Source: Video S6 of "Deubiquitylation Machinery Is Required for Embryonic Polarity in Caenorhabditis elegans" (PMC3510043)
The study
The authors remove putative deubiquitylating enzymes (enzymes that take ubiquitin off proteins) from Caenorhabditis elegans embryos by mutation and RNAi, film the one-cell embryo, and ask what these enzymes do in anterior-posterior polarity.

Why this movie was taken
It belongs to a set following the centrosome in live embryos. This embryo carries the math-33(tm3561) mutation, is depleted of USP-47 by RNAi, and also carries rpn-10(tm1349), a mutation in a ubiquitin recognition protein that makes poly-ubiquitylated proteins build up. It tests whether altering protein turnover matters when the two enzymes are missing. Beta-tubulin tagged with GFP (TBB-2::GFP, shown in grey) marks microtubules and is used to follow the centrosome. One panel, one embryo; the caption describes confocal stacks over time. The paper's figures put anterior at the left; this is not stated for the movie. Frame interval and scale are not given; no clock or scale bar is visible.

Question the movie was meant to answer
Where is the centrosome when it can first be seen, relative to the cell cortex and the paternal pronucleus, and how do its position and the embryo's outline change over time?

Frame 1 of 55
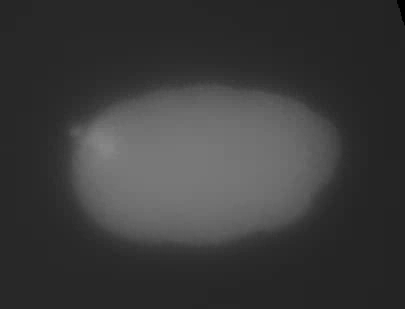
This is a one-cell *C. elegans* embryo, probably in meiosis II, with no identifiable centrosome yet. The egg supplies the cytoplasm and most of the tubulin, while the sperm brings the paternal pronucleus and centrioles. In wild type, these centrioles recruit pericentriolar material, become a microtubule-nucleating centrosome and lie close to the cortex, usually at the future posterior. Signals from the centrosome there locally relax the actomyosin cortex, which flows anteriorly, ruffles and helps separate the anterior and posterior PAR proteins.

The experiment asks whether this early centrosome-cortex relationship, altered or not by loss of MATH-33 and USP-47, depends on protein turnover, since the rpn-10 mutation should let poly-ubiquitylated proteins accumulate.

At present TBB-2::GFP fills the cytoplasm as a haze, consistent with mostly unpolymerised tubulin plus out-of-focus light. The one concentration is a fuzzy patch just inside one pole, beside a small body on the surface. I read the body as the first polar body and the patch as the second meiotic spindle, slightly out of focus. That would make this pole anterior, as in the paper's figures; an early centrosome is less likely there. No paternal pronucleus can be made out. The outline is mostly smooth, with a shallow flattening toward the opposite pole that cannot yet be called contraction.

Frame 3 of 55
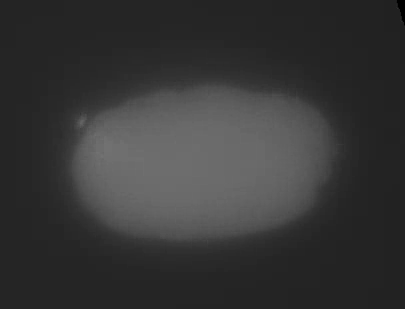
The embryo is probably still in meiosis II, and the fading of TBB-2::GFP inside the anterior pole need not mean that the spindle is disassembling. The patch weakens until it barely stands out, but in the same steps the polar body beside it sharpens and shifts clear of the cell surface. A change of focal depth that brings the polar body into view and leaves the spindle behind would do both. Microtubule depolymerisation returning tubulin to the soluble pool remains possible. Either way, a patch beside a polar body is better explained by the oocyte's meiotic spindle than by a sperm-derived centrosome, and the clearer polar body strengthens the anterior assignment.

The cortex may also be changing shape. The earlier shallow flattening has smoothed out, while shallow dips now appear along one side and the opposite, presumed posterior pole looks blunter and slightly drawn in. This could be early actomyosin contractility, though the dips are too slight to show polarised ruffling and depth could contribute. Neither centrosome nor paternal pronucleus is identifiable yet.

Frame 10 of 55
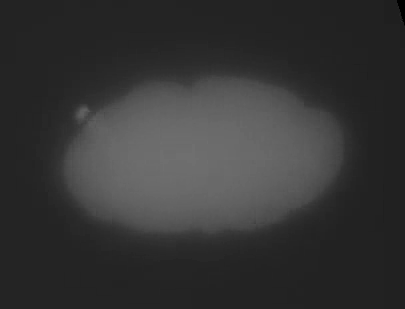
The embryo appears to finish meiosis II and extrude its second polar body. A compact, bright mass of TBB-2::GFP shows abruptly inside the anterior cortex just as the polar body leaves view, so this onset is probably the spindle coming into focus rather than assembling. A polar body was already outside, so this and the earlier faint patch are most likely one meiosis II spindle. When both are in view together, the mass moves toward the cortex beneath the polar body, from about 9% to 5% of embryo length from the edge, shrinks to a small wedge against it and disappears. That is what anaphase and extrusion would do, although a separate second body cannot yet be resolved. A maturing centrosome should instead persist and grow.

As the spindle signal vanishes, the cortex becomes visibly more contractile. A notch cuts into one flank near mid-embryo, another marks the posterior shoulder, and shallow dents appear opposite. This is probably actomyosin ruffling, which in wild type starts around meiotic completion and at first involves the whole cortex (PMC7848089). Because it reaches the posterior, no smooth domain has yet formed there. Neither centrosome nor paternal pronucleus is identifiable.

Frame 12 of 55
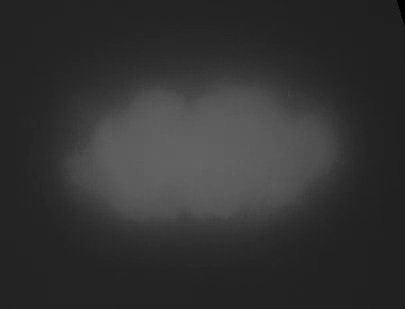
The embryo's cortex is indented in several places around its circumference, probably by actomyosin ruffling, but most of the change over this interval looks like a change of depth rather than physiology. The polar body all but vanishes in one step while the TBB-2::GFP haze dims, the edge blurs and the outline narrows, as expected if the focal plane moves toward the top or bottom of the embryo.

The mid-embryo notch stays in place and looks deeper, now facing a smaller indentation on the opposite flank. The posterior shoulder remains indented, and the anterior end looks stepped beneath where the polar body lay. These are probably furrows extending through depth, still without a smooth posterior domain.

Neither centrosome nor paternal pronucleus is visible here, but one could lie in another plane.

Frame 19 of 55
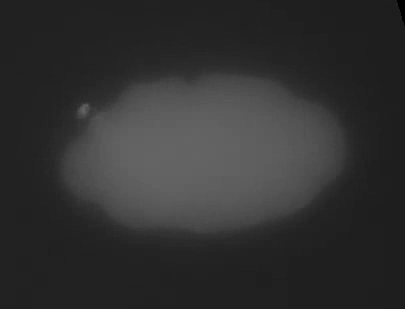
The embryo has completed meiosis, because a second polar body can now be told from the first, and its cortex is still contracting. When the first body blurs midway through the interval, a second, separate bright body comes into focus between it and the cell surface, where the spindle signal had vanished. The first then returns sharply. This confirms that the focal depth is changing, and the mid-embryo notch persists across these planes, so it is a real furrow.

For most of the interval the indentations hold their positions. By the end, the mid-embryo notch is shallower, the dent opposite it has nearly gone and the posterior shoulder has softened. The anterior end is now drawn in on both sides, leaving a blunt lobe at the pole and a gap beneath the polar body. Anterior-directed actomyosin flow with posterior relaxation could produce this, as in wild type. But the outline also smooths and recovers with the change of depth, and the posterior flank keeps a slight kink, so polarisation is not established.

TBB-2::GFP remains diffuse, with no identifiable centrosome or paternal pronucleus. Any centrosome present is either nucleating few microtubules or lies outside these planes.

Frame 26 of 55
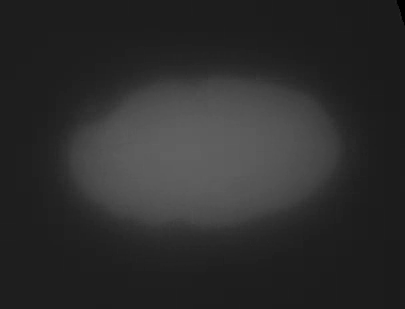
The embryo's actomyosin cortex tightens briefly around mid-embryo, then appears to relax. The dent opposite the persistent notch returns, making the pair look like a shallow, ring-like constriction, while the anterior lobe stays pinched; the dent deepens while the polar body is still sharp, so depth alone does not explain it. An early pseudocleavage furrow, which in wild type marks the boundary between contractile anterior and smooth posterior cortex, could look like this, but so could unpolarised ruffling.

The posterior is angular during the constriction, then gradually rounds, losing a last corner on its shoulder near the end. That fits local relaxation, but both polar bodies blur and vanish as the whole edge softens, so defocus could hide small ruffles.

By the end, only a slight dent opposite the former notch and the anterior shoulder remain. TBB-2::GFP is still diffuse: neither a centrosome nor a paternal pronucleus is identifiable, so what drives any relaxation cannot be tested here.

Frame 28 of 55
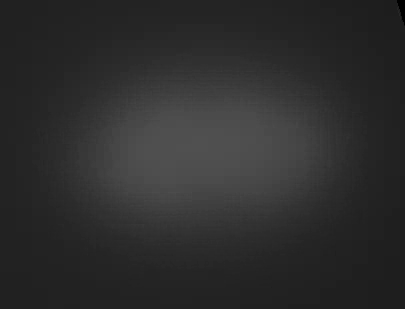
The embryo gives no readable change in physiology here, because the focal plane is leaving it. The TBB-2::GFP haze dims and spreads beyond the cell boundary over two steps, and the anterior shoulder and last slight dent dissolve with the rest of the edge. Tubulin loss would not explain this: soluble and polymerised TBB-2::GFP both fluoresce, so microtubule disassembly would redistribute the signal within the cell, and degradation would dim it without blurring the outline.

This weakens my earlier suggestion that the posterior cortex relaxed, since its smoothing came just before this loss of focus and may have been its first stage. The losses of focus so far come at irregular intervals, which fits a time series whose plane drifts or is readjusted better than an orderly walk through one stack. Some earlier appearances and losses of furrows, like those of the polar bodies, may still reflect depth rather than time.

Neither centrosome nor paternal pronucleus could be resolved in such a plane, so their absence here says nothing about centrosome maturation or position.

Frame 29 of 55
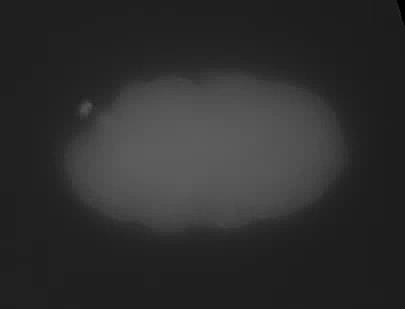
The embryo's cortex is still contractile, and its indentations now lie from mid-embryo toward the anterior. In this single step the polar body and cell edge return to focus together, too abruptly for a shape change, so this is probably a new plane or the start of the next stack. A notch near mid-embryo faces shallow dents on the opposite flank, a smaller dip lies anterior to it, and the anterior shoulder under the polar body remains drawn in.

The posterior half is mostly smooth and evenly curved even with the edge readable, so its smoothness is not only defocus; this restores some weight to posterior relaxation, which I had discounted. In wild type, signals from the centrosome produce such an asymmetry, with the pseudocleavage furrow at its border. One plane cannot establish that here.

TBB-2::GFP stays diffuse, without a focus near the posterior cortex or a dark paternal pronucleus, so any centrosome is either weakly nucleating microtubules or at another depth.

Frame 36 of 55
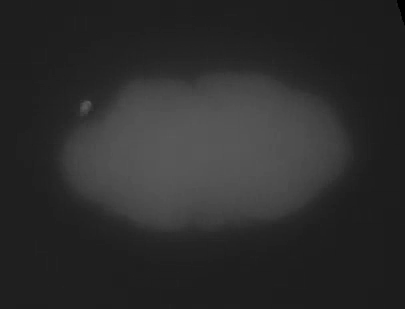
The embryo's cortex becomes more contractile over its whole length, and the posterior does not stay relaxed. The mid-embryo notch persists, and the dent opposite sharpens briefly before becoming broader and shallower. The anterior lobe is drawn in on both flanks, while a new shoulder forms on the posterior flank on the notch side and that pole tapers. Most of this change comes early, within about two steps, and is then largely held. The new shape survives the polar body's fading and return, so it is probably a real deformation rather than a depth effect alone.

This corrects my last note: the smooth posterior was temporary or specific to that plane. Actomyosin contraction without a stable posterior relaxed zone would explain indentations toward both poles, although a developing pseudocleavage furrow could contribute at mid-embryo.

TBB-2::GFP remains diffuse, with neither a centrosome nor a paternal pronucleus identifiable. The cortex is therefore contracting before any robust microtubule focus is visible in these planes, but a weak or deeper centrosome remains possible.

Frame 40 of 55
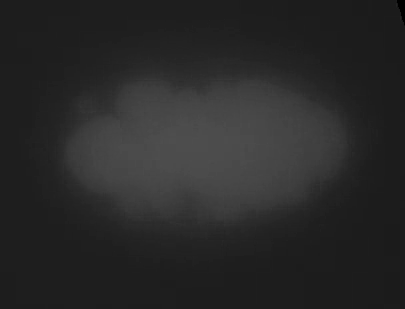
The embryo's actomyosin cortex keeps contracting, now most strongly from mid-embryo to the anterior. Over the first two steps, while the polar body stays sharp, the single mid-embryo notch becomes two closely spaced notches with a small bulge between them. The anterior lobe is also cut off more steeply on both flanks. Neighbouring patches of cortex are probably contracting separately, as in ruffling, whereas one maturing pseudocleavage furrow should deepen at a single site.

The posterior flanks are flatter and less indented than the anterior, but a small dent near the posterior pole remains at the end. The anterior bias is therefore suggestive, without a clear relaxed domain.

Over the last two steps the polar body fades and the TBB-2::GFP haze dims, so the apparent deepening of the dent opposite the notches may reflect a change of depth. The paired notches and anterior lobe persist through it. Neither centrosome nor paternal pronucleus is identifiable, so this contractility cannot be tied to a centrosome's position.

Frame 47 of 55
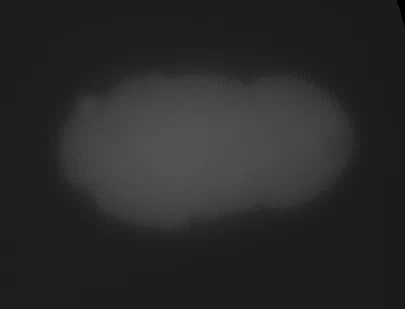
The embryo now looks more convincingly polarised: a probable centrosome appears at its posterior cortex, and then the actomyosin cortex appears to move anteriorly while the posterior rounds up and smooths. A tiny TBB-2::GFP spot shows at the posterior pole early in the interval, brightens over the next few steps and shifts slightly along the cortex, staying within about 1% of embryo length of the edge. In the paper's wild-type movie, the centrosome first appears as just such a spot in the same place. This one then fades from view, but that need not mean it is lost, since the polar body is blurred too and the wild-type spot also comes and goes. Surface material is less likely but not excluded. No paternal pronucleus is clear beside it.

With the edge back in focus, the paired notches read as one furrow. While the spot is visible, this furrow drifts toward the polar body, from about 42% to 35% of embryo length, and then shallows, as anterior-directed cortical flow would predict. A first shallow dent at the front of the posterior appears on the flank opposite the polar body when the spot is brightest. Late and quickly, the tapered posterior becomes a broad, even lobe with a shallow waist on both flanks. In wild type, a pseudocleavage furrow forms at such a boundary. The order, spot first and rounding after, suits a local centrosome signal but does not prove one.

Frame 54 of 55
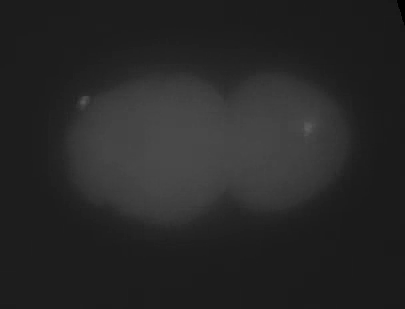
The embryo is now clearly polarised in shape, with a pseudocleavage furrow between a large anterior and a smooth, rounded posterior. The shallow waist deepens on both flanks, fastest over the first few steps, and shifts from about 65% to 57% of embryo length from the anterior pole, as anterior-directed actomyosin flow would predict, then holds. Anterior ruffles largely smooth out. With no spindle visible, this is unlikely to be cytokinesis.

The centrosome, probably the earlier cortical spot, returns as a much stronger TBB-2::GFP focus with a short streak pointing inward, as maturing pericentriolar material nucleates more microtubules. It is off the cortex now: about 6% of embryo length from the edge when it first brightens, 11% one step later, and then nearly constant to the end. The jump coincides with a sharpening polar body, so part of it may be depth, but the new position is held. In the paper's wild-type movie, the centrosomes also leave the cortex after furrowing begins, to about 10%. The focus dims once, along with the polar body, so that is probably defocus. Its final slight elongation could be a centrosome pair beginning to separate.

The cytoplasm is faintly dimmer between the focus and the posterior cortex, which could be the paternal pronucleus, but it has no clear edge, so attachment cannot be judged.

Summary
In a one-cell *C. elegans* embryo, sperm-derived centrioles build a centrosome. In wild type, signals from it relax the posterior actomyosin cortex, so cortex flows anteriorly and polarity forms. The interval is unknown, so times are frame numbers.

This embryo starts in meiosis II: one polar body is already out, and the TBB-2::GFP mass beneath it is probably a single spindle that shrinks against the anterior cortex (frames 1–10). A second polar body is seen by frames 16–17. The cortex contracts along most of its length, with notches at mid-embryo and toward both poles (frames 10–40). A smooth posterior at frame 29 is lost by frame 36. Focus changes, worst at frames 12 and 28, make some furrow changes uncertain.

A tiny spot, probably the centrosome, appears at the posterior cortex at frames 41–44. The main furrow drifts anteriorly, the posterior rounds up and a waist forms on both flanks by frames 46–47. By frame 54 the waist is a probable pseudocleavage furrow, anterior ruffles have largely smoothed, and a brighter centrosome sits inside the posterior lobe. Polarity therefore looks established by shape; PAR proteins were not imaged.

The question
Mostly answered for the cortex. The probable centrosome is first seen at the posterior cortex, within about 1% of embryo length of the edge (frames 41–44), as in the paper's wild-type movie. It is lost from view, then returns brighter at about 6% (frame 49) and holds at 11–12% (frames 50–54). That the spot and the later focus are one object is likely, not proven. The outline goes from nearly smooth (frame 1), to indented along its length (frames 12, 36), to two rounded lobes (frame 54).

Its relation to the paternal pronucleus is not answered: a faint dimmer patch beside the focus (frames 49–54) is too weak to call. Depth is uncertain, so an earlier centrosome could be missed. The companion movies of embryos lacking only the two enzymes show both outcomes, one centrosome first seen on the pronucleus and one near the cortex, so this single embryo cannot show that rpn-10 restores cortical contact.

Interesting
1. The cortex contracts for much of the movie before a centrosome is visible, and early posterior smoothing does not last (frames 29, 36). The wild-type movie also ruffles before its spot appears, so the order is normal; whether the wait is longer here cannot be read without a frame interval. Test: image myosin, PAR-2 and a centriole marker together in timed stacks, with each genotype and wild type.

2. A faint cortical spot precedes the waist, while a strong microtubule focus follows it (frames 41–49). The signal may need the centrosome nearby but few microtubules; in other work, severe microtubule depletion barely delays symmetry breaking (PMC7848089). Confidence is moderate for the order and low for the cause. Test: image SPD-5 and AIR-1 with tubulin, and ablate the centrosome before furrowing.

3. The centrosome leaves the cortex as the furrow deepens (frames 44–50), as it also does in the wild-type movie. Cytoplasmic flow, microtubule forces or pronuclear movement could carry it. The change is clear in projection, although focus also shifts; its cause is not. Test: track it in three dimensions with a nuclear marker and yolk-granule flow, and reduce dynein or myosin.

